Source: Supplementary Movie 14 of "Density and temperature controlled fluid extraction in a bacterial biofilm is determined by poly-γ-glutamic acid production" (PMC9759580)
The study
The authors place a 3 µl drop of Bacillus subtilis on MSgg agar, a biofilm-promoting medium, and film the young colony in brightfield from below, through the agar, during its first hours at 38 °C. They compare the wild type NCIB 3610 with mutants lacking single matrix components.

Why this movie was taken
By its place in the text, it is a particle image velocimetry (PIV) analysis of the epsA-O deletion strain, which cannot make the extracellular polysaccharide; the frames carry no strain label. It is a computed map, not fluorescence. Colour gives velocity magnitude, from dark blue (slow) to yellow (2.5e-05 m/s, i.e. 25 µm/s); small black arrows give local direction and speed. In the paper's matching wild-type figure, the blue region is the colony and the red region is the agar outside it. One panel; no clock or scale bar is printed, and the frame interval and colony age are not stated for this movie.

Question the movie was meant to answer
Is there movement within the colony of this strain, and if so how fast, in what pattern and where?

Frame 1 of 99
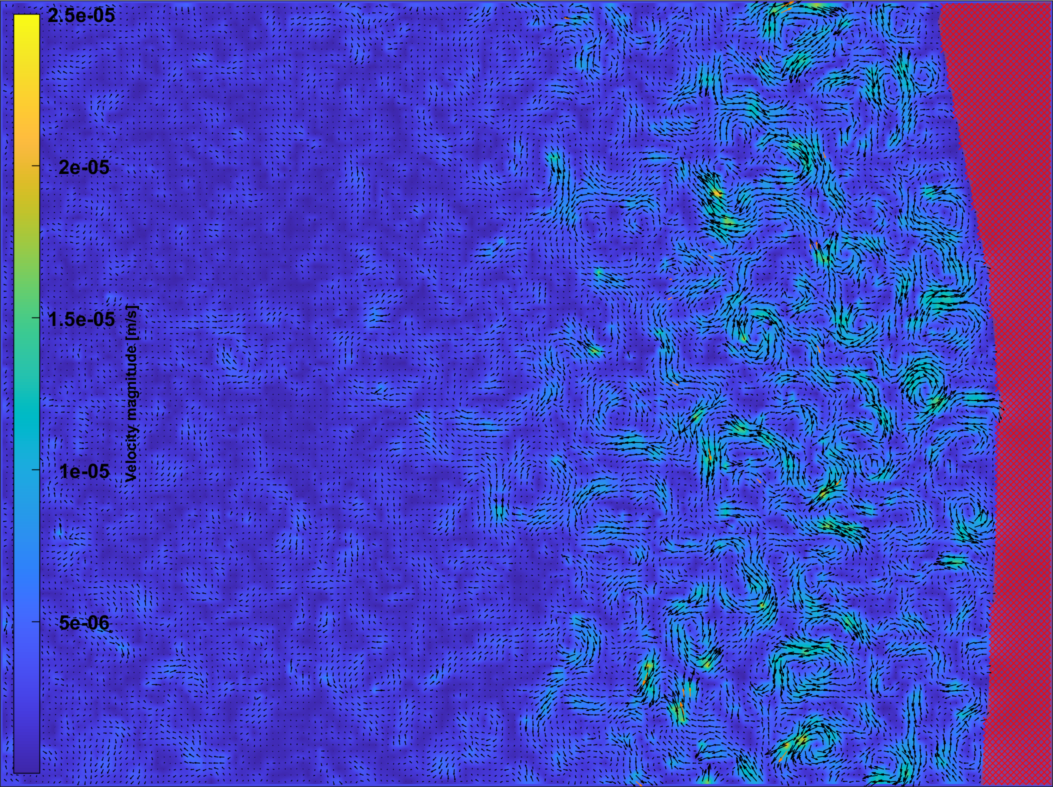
The outer band of the colony is in vigorous collective motion, while the interior is much quieter. A *B. subtilis* colony starts as a dense layer of rods in a thin liquid film on agar. Some cells swim with rotating flagella, while others stop, form chains and secrete matrix: exopolysaccharide, TasA fibres and the BslA surface coat. This strain, presumably the epsA-O deletion, lacks the polysaccharide, which in other work is thought to raise osmotic pressure in the colony [PMC9486643]. The operon encodes EpsE too, a clutch that disengages the flagellar motor [PMC3000366], so its loss could leave more cells motile. The experiment asks whether flow needs this polysaccharide.

Here, cells behind the agar boundary move in short jets and small closed swirls turning in either sense, with streams mostly at about 5–12 µm/s and a band average near 5. Isolated faster spots may partly be tracking errors. Neighbouring streams run in different directions with no common outward drift, so this is not colony expansion. It resembles the active turbulence known from dense swimming bacteria, probably driven by flagella, though the map cannot show them. The band has no sharp inner wall: speed falls gradually to about half some 375 µm behind the edge. The deepest cells register about 1–2 µm/s, several times what the same tracking gives for motionless cells, so they probably move slowly too. They may be chained, crowded or short of oxygen, or a thicker layer may hide part of their movement from below.

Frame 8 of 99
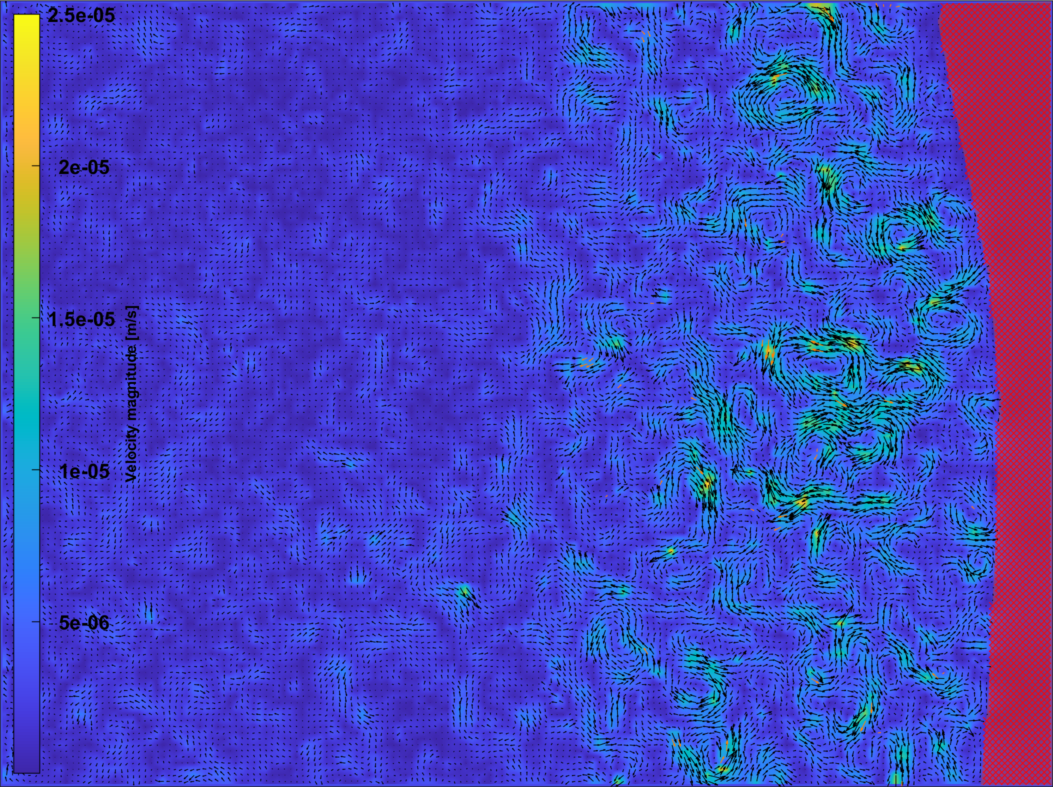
The outer cells keep swirling while the pattern turns over within a second: the brightfield recording behind this map has a clock, which puts frames 0.1 s apart. A round vortex just behind the colony edge keeps its place for about four frames, then opens into an arc and is gone by the end, while another forms farther along the edge and persists. Because neighbouring frames share these structures, they are real coherent motion rather than tracking noise. Such turnover is expected of dense swimmers: in other work, rods align with their neighbours and push fluid together, but the aligned streams are unstable, bend and break up.

By the end, streams in the middle of the band have strengthened locally to roughly 10–12 µm/s, with spots near 15–18, probably a passing fluctuation. The edge has not advanced, so the flow recirculates within the colony, where it could mix nutrients and oxygen. Deeper cells remain slow, and the inner limit of the active band is unchanged; one brief fast spot there does not show that the interior has mobilised.

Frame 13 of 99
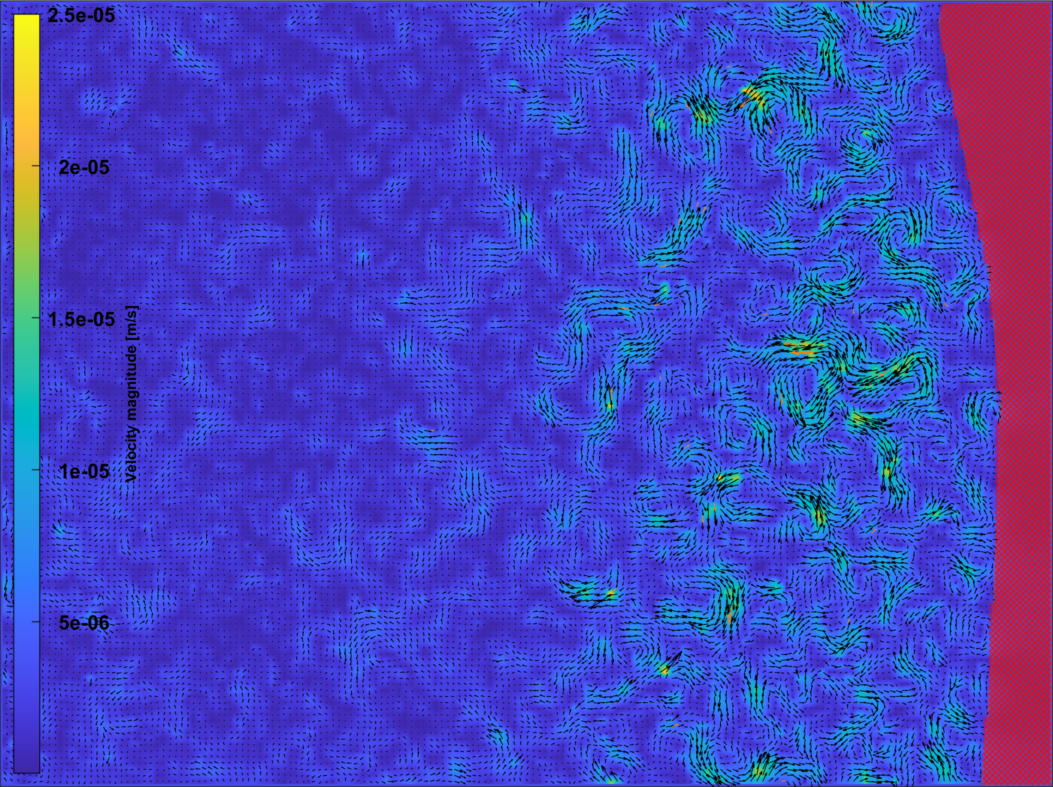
The outer cells can hold a stream together through the whole interval: one jet complex mid-band, close to the edge, stays active throughout. Its cells keep moving at roughly 9–12 µm/s, with spots near 15–18, while the path deforms from compact loops into a winding stream with a branch trailing away. Elsewhere, a round vortex survives about four frames, then opens into an arc, and a weaker one deeper in the band closes and breaks up within about two.

This spread of lifetimes, from about 0.2 s to more than half a second, fits self-propelled rods that hold their neighbours in line until bending disrupts them. A steady push from osmotic swelling or surface tension should instead favour one direction, and none emerges. If this is the epsA-O mutant, vigorous flow does not require its polysaccharide.

Curved streams strengthen at the band's inner margin, but similar ones have come and gone there. The deep interior stays slow and the colony edge stays put.

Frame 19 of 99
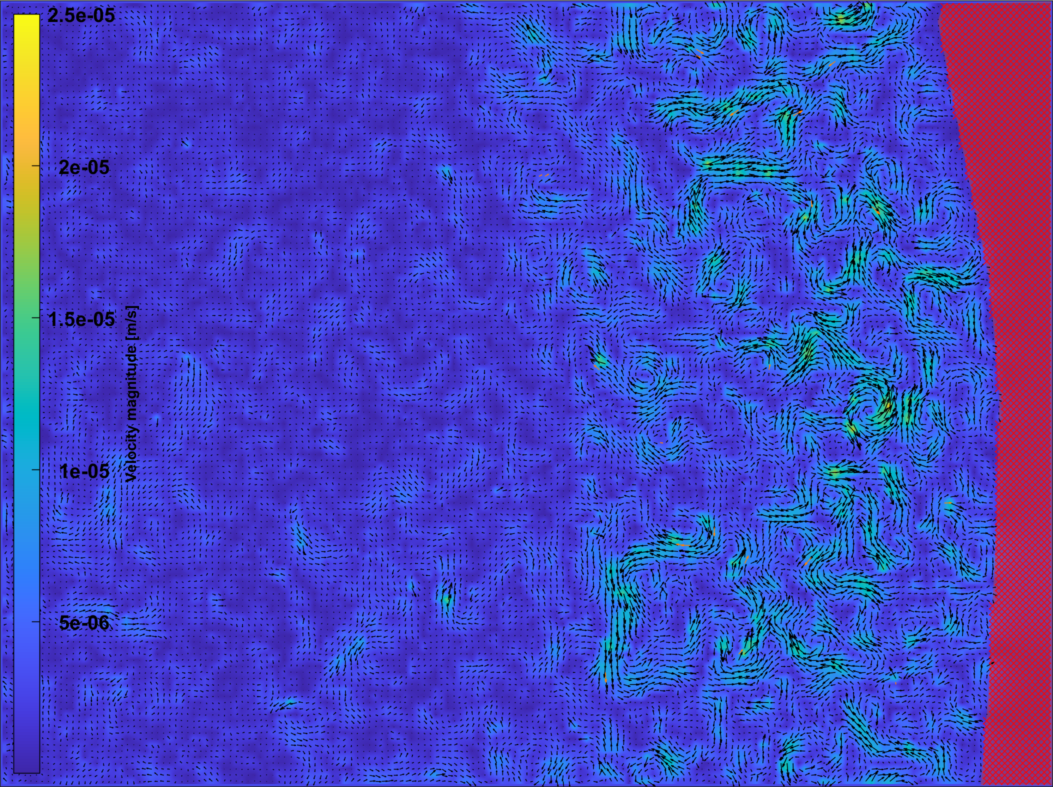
The long-lived jet near the colony edge rolls up into a vortex. Its cells first rush along a sharply bent stream at about 10–12 µm/s, with patches near 15–19. The stream then curls round, and by the end the cells circle a quiet centre at roughly 9–12 µm/s beside a strong neighbouring stream. The vortex is about 50 µm across. This is how an aligned stream of swimmers would be expected to fail: a small bend turns the rods, the turned rods push fluid sideways, and the bend grows. The map shows the bending, not the rod alignment or flagella assumed to cause it.

At the band's inner margin, the earlier curved streams have faded. Elsewhere along it, a small active patch lengthens over about three frames into a stream that runs along the quiet interior and turns outward at both ends. The slower, perhaps denser or chained cells there may act as a soft wall, though one stream cannot show this. The interior is not recruited, and the colony edge has not advanced.

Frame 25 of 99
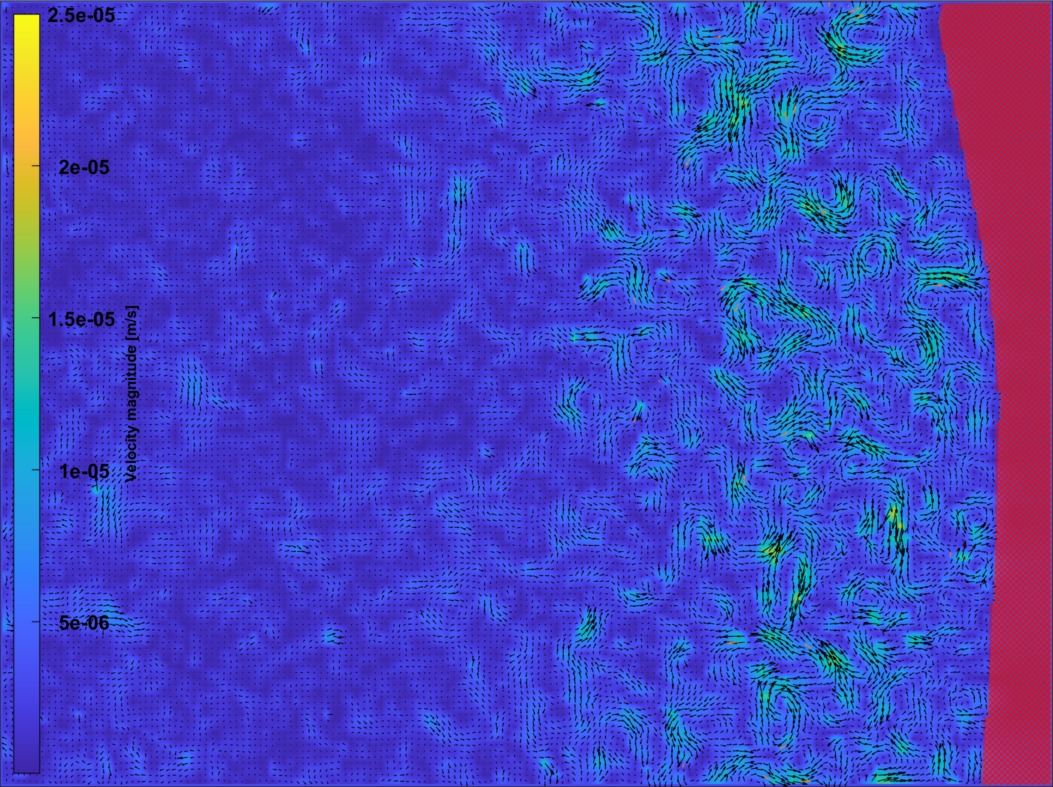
The outer cells replace their flow structures about as fast as they lose them, so the band stays active while its pattern turns over. The vortex near the colony edge weakens and shrinks over two frames and is gone by the third. Deeper in the band, cells begin circling in a new vortex, which strengthens, then stretches into an angular loop feeding a side stream. Elsewhere a jet complex forms early and keeps running at roughly 9–12 µm/s, with a core near 15, to the end, so long-lived jets are not confined to one site.

At this scale viscosity stops fluid almost at once when pushing ceases, so these flows need continuous drive. Vortices probably fade when their rods fall out of alignment rather than when the cells stop swimming.

The stream beside the quiet interior breaks up within about three frames, which gives my soft-wall idea no further support. The interior stays slow and the colony edge fixed.

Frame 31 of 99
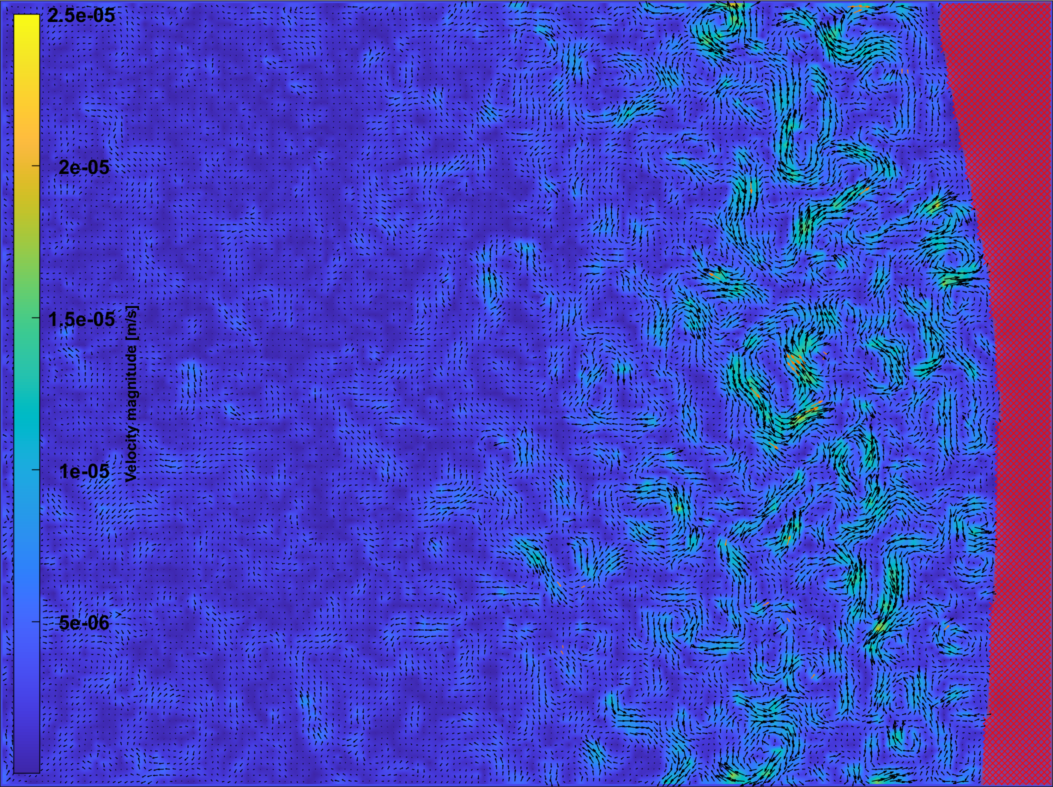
The outer cells gather scattered streams into one large vortex mid-band. The angular loop there first breaks into short jets. One jet then bends, its neighbours join the turn, and over about three frames the cells form a tall, nearly closed ring. It is still running at the end, mostly at 9–12 µm/s with spots near 15–18, around a slow centre. At about 75 by 95 µm it is at the large end of the loops seen so far. Vortices can therefore grow by recruiting separate streams, as well as by one stream rolling up. Probably, fluid pushed by each group of rods turns nearby groups until they circulate together.

Closer to the colony edge, a long stream outlasts the whole interval and becomes joined to a neighbouring stream through a U-shaped bend. A stream meeting the edge also curls into a small vortex, so flow turns back where the liquid film ends.

Short arcs appear at the inner margin by the end, too briefly to show spreading. The interior remains slow and the colony edge fixed.

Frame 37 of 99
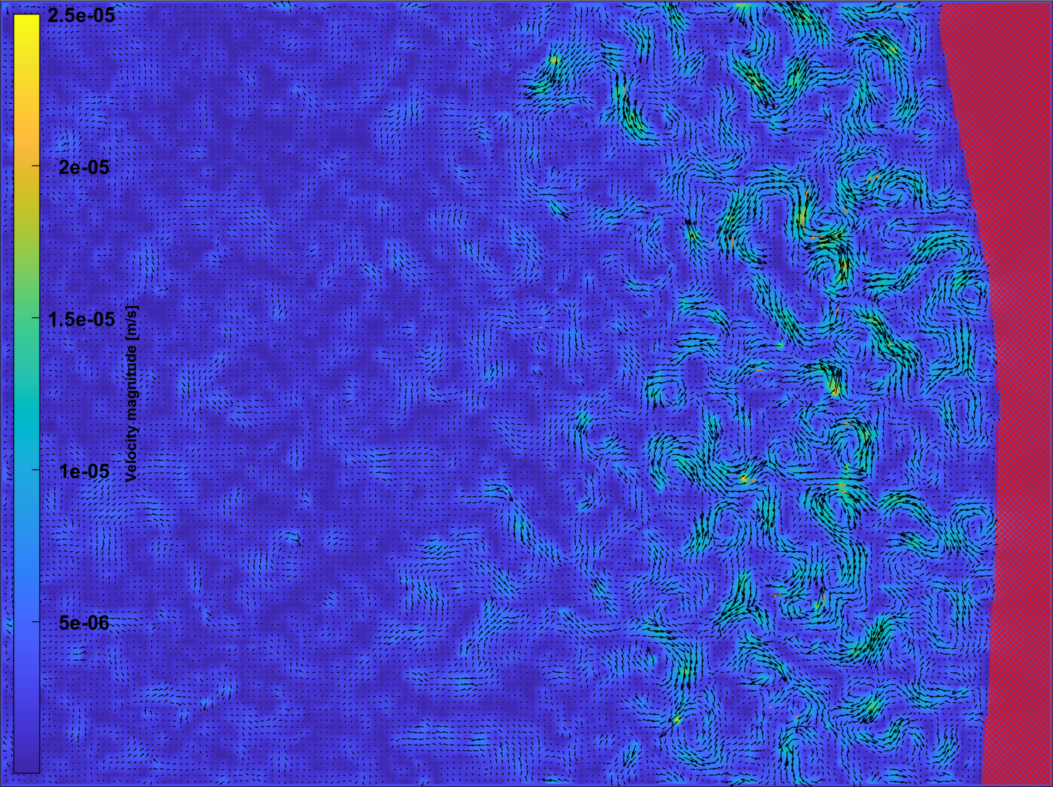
The large vortex breaks open, and its cells pass into straighter streams. The ring keeps turning at 10–12 µm/s for about two more frames, then one limb peels away into a long, nearly straight stream while the opposite limb contracts into a short, fast bend. Both weaken soon after, and no ring remains by the end. In confined dense *B. subtilis*, vortices were most stable at about 60–90 µm, twice the distance over which free flow stays correlated [PMC6203773]. A loop this large may strain the distance over which the rods can hold one another in alignment, but one example cannot show that.

Neighbouring cells meanwhile curl into a smaller round vortex that lasts only a few frames before opening into arcs, so activity is redistributed rather than lost.

At one stretch of the inner margin, cells keep streaming for about five frames, ending with two patches near 10–13 µm/s. This is a stronger local incursion than the earlier short arcs. Swimmers may have been carried inward, or slow cells there stirred briefly. The deeper interior stays slow and the colony edge fixed.

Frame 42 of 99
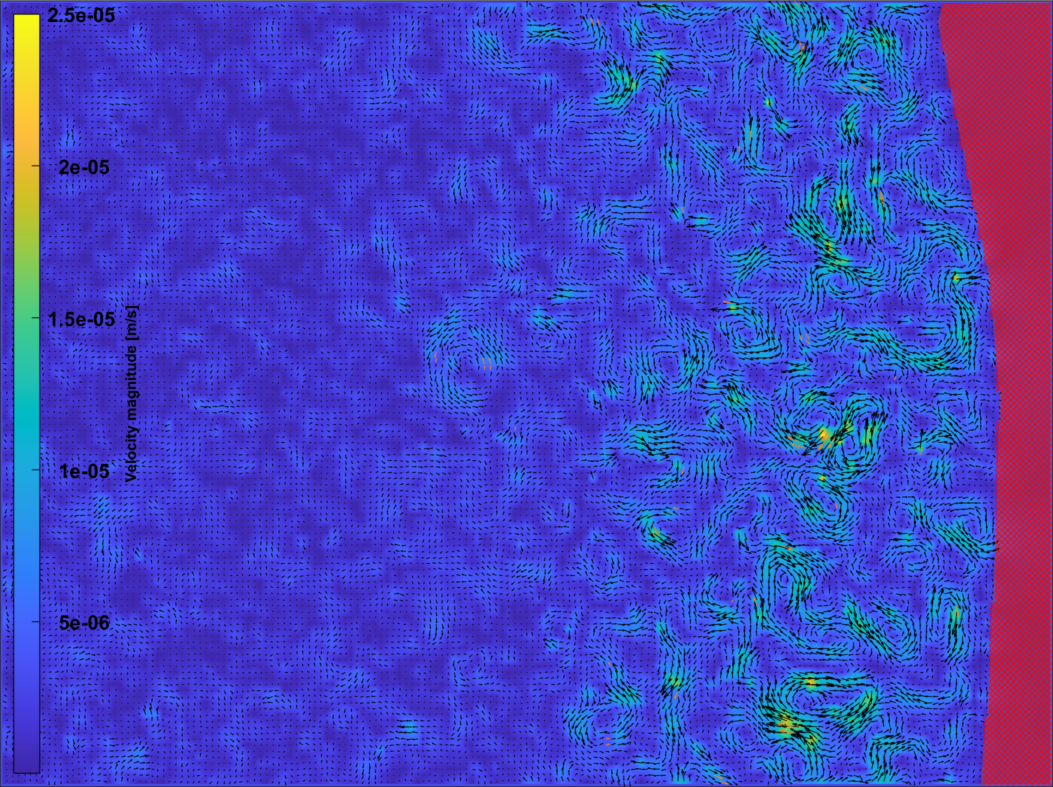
Some cells in the quiet interior briefly move together, well behind the active band. A faint stirring with one fast point is followed by a weak ring that becomes clearer and is still present at the end, mostly near 4–6 µm/s. Its gradual rise over several frames argues against random tracking noise, so at least some inner cells or fluid can still move together. The brightfield texture there shows no bubble or clump, so a pocket of swimmers, or fluid dragged by them, is the likelier cause. The surrounding interior stays slow.

In the outer band, an arc weakens, then its cells resume circling beside a patch that holds its place for three frames. It moves at about 10–15 µm/s; brief readings above 20 there are probably partly tracking errors. Farther along, jets close into an elongated, fast vortex over the last two or three frames.

The earlier incursion at the inner margin persists as one stream near 10–14 µm/s without spreading deeper. The colony edge stays fixed.

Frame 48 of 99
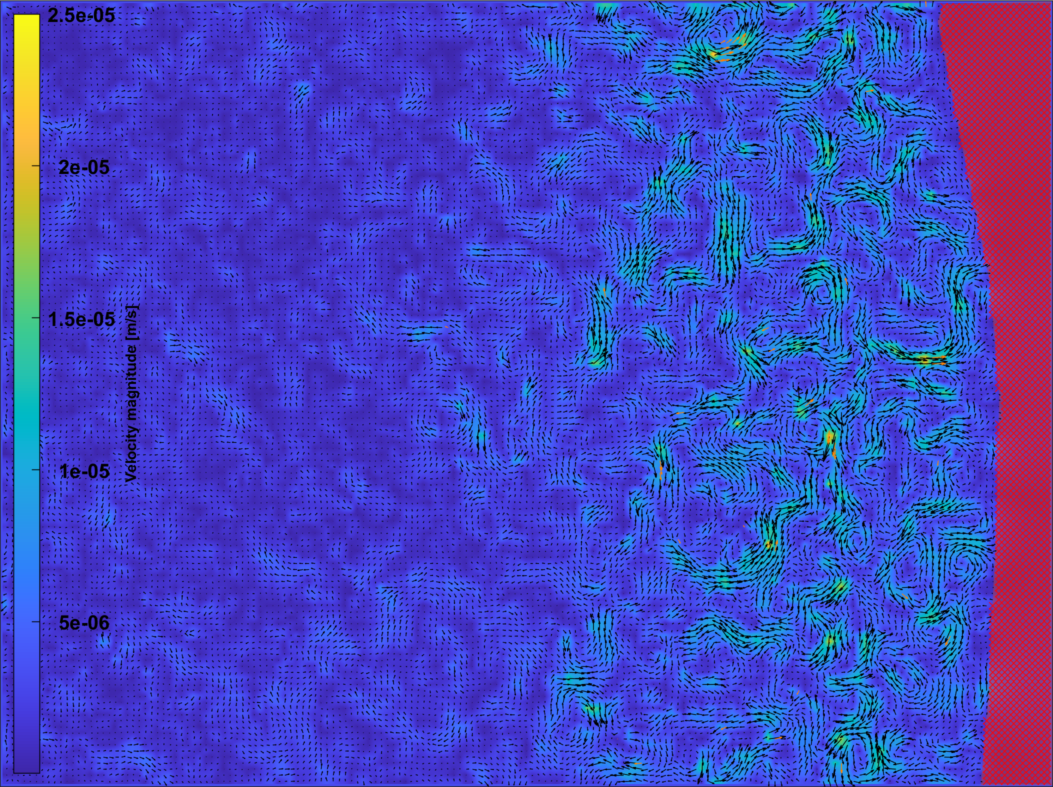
The outer cells lose two of their fastest vortices but keep the band active through new streams. The cells circling beside the persistent fast patch tighten into a clear round vortex for two or three frames, at about 10–13 µm/s with spots near 16–20, then open into a narrow, straighter stream. The elongated vortex holds for about three frames before breaking into short jets. Near the colony edge, a stream bending along the boundary lasts the whole interval. The edge may stabilise flow, perhaps because fewer competing streams can reach it from outside.

At the inner margin, a small patch grows over about four frames into a stream parallel to the quiet interior, near 8–10 µm/s. This modestly revives the soft-wall idea I had set aside.

The ring inside the interior opens into a weak arc, then short streaks slightly closer to the band. Its persistence strengthens the case for real local movement, and the brightfield texture still shows no bubble or clump; a few single fast points among the streaks are probably tracking errors. The surrounding interior stays slow and the edge fixed.

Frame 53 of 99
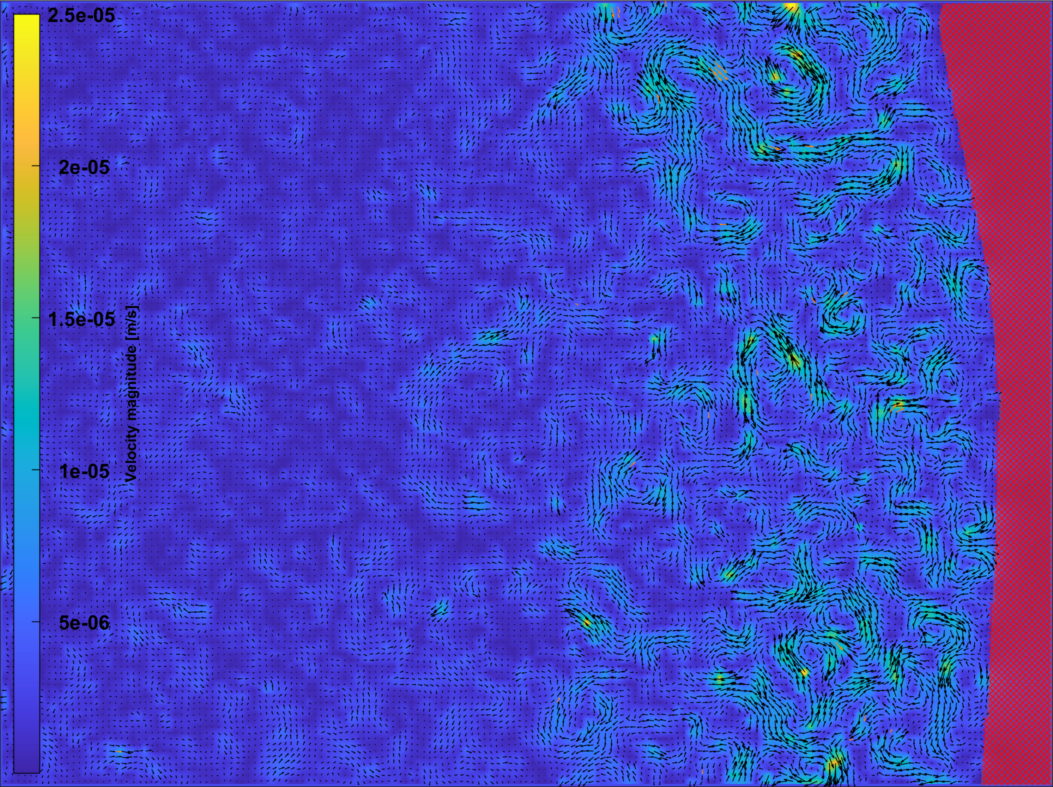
The outer cells run two streams side by side as a hairpin in mid-band. One jet forms early and stays active to the end, at about 9–10 µm/s with spots near 15. A second strengthens beside it at a sharp angle, and their upper ends draw together over the last two or three frames. Meanwhile, a round vortex keeps turning for about three frames and fades, and a small one appears close by at the end. A U-shaped stream deeper in the band straightens, then shrinks to a patch.

The stream along the quiet interior is nearly gone within two frames, so it again gives little support to a soft wall. Elsewhere at that margin, streams link into a long winding path with a branch reaching inward.

Behind the band, a broad, weak arc develops over the last few frames, mostly at 4–5 µm/s with spots to 8, near the earlier ring and streaks. Its breadth suggests fluid dragged by neighbouring swimmers, or a sparse motile pocket, rather than one drifting object. The deeper interior stays slow and the colony edge fixed.

